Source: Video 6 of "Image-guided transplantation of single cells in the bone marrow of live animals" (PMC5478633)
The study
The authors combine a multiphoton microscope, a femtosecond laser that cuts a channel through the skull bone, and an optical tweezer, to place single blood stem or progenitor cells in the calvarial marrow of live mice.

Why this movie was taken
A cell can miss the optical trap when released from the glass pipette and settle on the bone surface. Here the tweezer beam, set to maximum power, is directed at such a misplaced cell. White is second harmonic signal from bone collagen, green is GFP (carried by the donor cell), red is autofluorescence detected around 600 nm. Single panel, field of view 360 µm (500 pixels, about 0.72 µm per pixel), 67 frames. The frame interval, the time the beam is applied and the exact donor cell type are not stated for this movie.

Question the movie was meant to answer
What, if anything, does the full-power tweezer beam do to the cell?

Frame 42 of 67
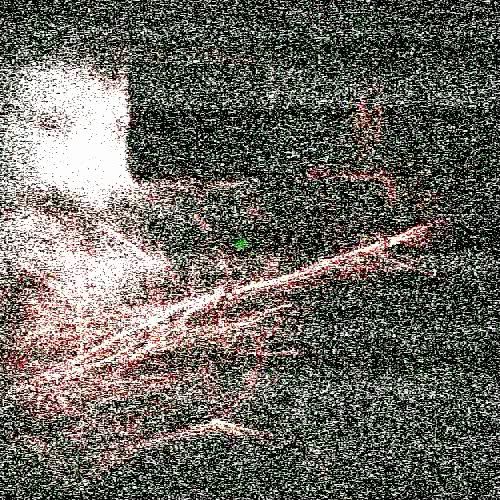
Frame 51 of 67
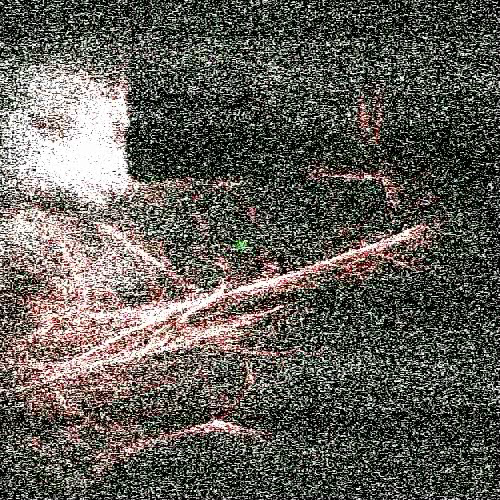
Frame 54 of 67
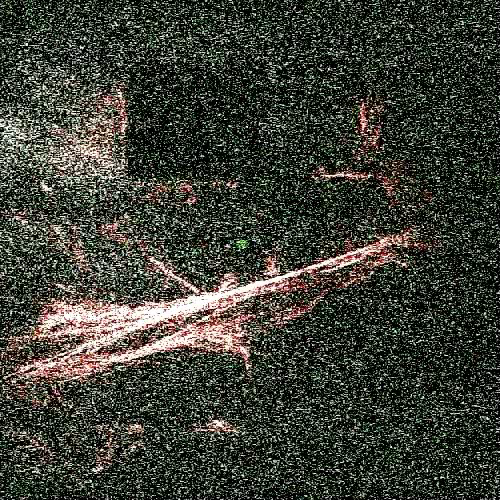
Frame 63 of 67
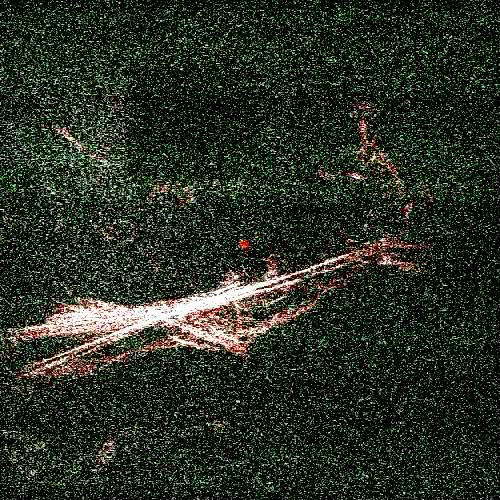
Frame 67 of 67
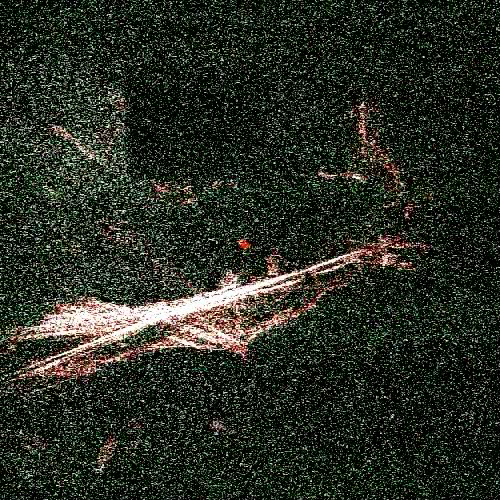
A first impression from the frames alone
Donor cell switches from GFP emission to lasting emission near 600 nm while staying compact. Seen: the cell is GFP-positive whenever in section up to about frame 59, is mixed or orange around frames 60-61, and emits only in the 600 nm channel in frames 63-67, with GFP near background and no matching jump in nearby collagen. Established: intense light can bleach GFP, GFP can convert to red-emitting forms under oxidative or low-oxygen conditions, and multiphoton damage can raise autofluorescence in cells. Inference: the full-power beam changes the cell photochemically instead of dragging or bursting it. If it is GFP conversion, the switch would report local redox or oxygen state on exposed bone. If it is damage autofluorescence, it would be a label-free sign of targeted killing. The background mentions neither outcome.

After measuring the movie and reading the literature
Laser-killed cell turns from green to red
In one movie of one cell, a misplaced green donor cell on the skull becomes red within a few frames and stays red, which fits laser damage in a movie its authors captioned "targeted killing" with a red autofluorescence channel.

What cannot be shown comes first. This is one cell in one movie. There is no GFP-negative cell, no beam-off cell, no spectrum and no beam log, so the cause and the red emitter are inferred. Focus also shifts during the switch: frames 60-67 sit about halfway between a plane where the cell was clearly green and a plane where it was out of sight. Part of the green loss may therefore be defocus.

What is seen is still clear. A misplaced donor blood progenitor carrying GFP lies on the skull. It is green until frame 56. In frame 57 its right half carries equal green and red display signal while its left half is unchanged. Red falls back in frames 58-59, then rises to a bright level that holds for 6 of 6 frames, 62-67, without decay. Green is near background at the end, with a weak remainder. Focus cannot make the red, because the planes on both sides showed no red spot earlier. Collagen and background red stay flat, so channels were not swapped. The cell stays about 6 µm across, and its bright spot ends about 3 µm to the right. The partial start and the shift would fit a focused beam hitting one side, though beam position is not recorded.

The authors supply most of the explanation. The caption calls the movie targeted killing and labels red as autofluorescence at 600 nm. The text says all progenitors die at once at 3.5 times trapping power and that stuck cells are destroyed this way. Figure 3d plots the death curve, and Supplementary Figure 2 draws a cell killing beam from the femtosecond laser. The switch itself is not described or measured in the passages read, so it is partly reported.

The nearest known result I opened is that rising endogenous fluorescence marks multiphoton damage (PMC4208781). That is my leading answer for the red, at about 0.6. Red conversion of GFP is established under blue or violet light and remains possible. Uptake of injected rhodamine dextran is less likely, as no red haze is seen.

None of the three other movies opened repeats the exposure or gives a red control. The idea that the switch reports oxygen or redox state on bone has no support. The finding is real, very probably laser damage, and ordinary.

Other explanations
1. GFP green-to-red conversion as the emitter (about 0.25). For: green loss and red gain in the same half-cell in frame 57; EGFP forms emitting near 600 nm are known. Against: the conversions I read use 405 or 470-488 nm light, some with added reagents; part of the green loss may be focus. Nothing supports a redox or oxygen readout.
2. Dye uptake by a leaky dead cell (about 0.1). For: Methods inject rhodamine-B dextran. Against: no red haze or vessels in this movie; caption says autofluorescence; whether dye was injected for this animal is unknown.
3. Focus change (explains part of the green loss, about 0.5; explains the red gain, about 0.03). Against it for red: bracketing planes show no red spot.
4. Channel or display change (under 0.03): collagen and background red stay flat.
5. Bleaching alone (under 0.02): does not give red gain.

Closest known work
Nearest: PMC4208781 (opened): rising endogenous fluorescence marks multiphoton photodamage in cells and tissue, also in vivo. Same: intense near-infrared light, local new fluorescence. Differs: picosecond scanning, no GFP, mostly brain tissue, hundreds of scans. Left as new: only that one GFP donor cell on bone shows red gain with green loss in few frames, emitter unknown.
PMC4493561 (opened): EGFP turned red in living cells with 405 nm light, peak near 612 nm. Differs: one-photon, not killing.
PMC7405548 (opened): EGFP forms at 565 and 600 nm under low oxygen with reductants, blue light, purified protein.
PMC6054609 (opened): femtosecond killing of GFP stem cells in mouse gut; the red is added propidium iodide.
PMC6722566 (opened): review of tweezer damage, including femtosecond traps.
PMC10939229 and PMC5645135 (opened): photodamage-monitored microscope; two-photon ablation of eGFP cells; passages read do not describe a colour switch.
PMC4575167 (not opened): GCaMP green-to-red conversion.

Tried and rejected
Channel switch and sample drift were tested and rejected. Focus was tested again on a finer axis: rejected for the red gain, not rejected for part of the green loss; my earlier statement that focus was excluded is withdrawn. Other movies as controls failed for lack of a red channel or of killing. Beam onset was not recoverable. Searches found no paper with tweezer killing and this colour switch. The redox reading was dropped for lack of evidence.

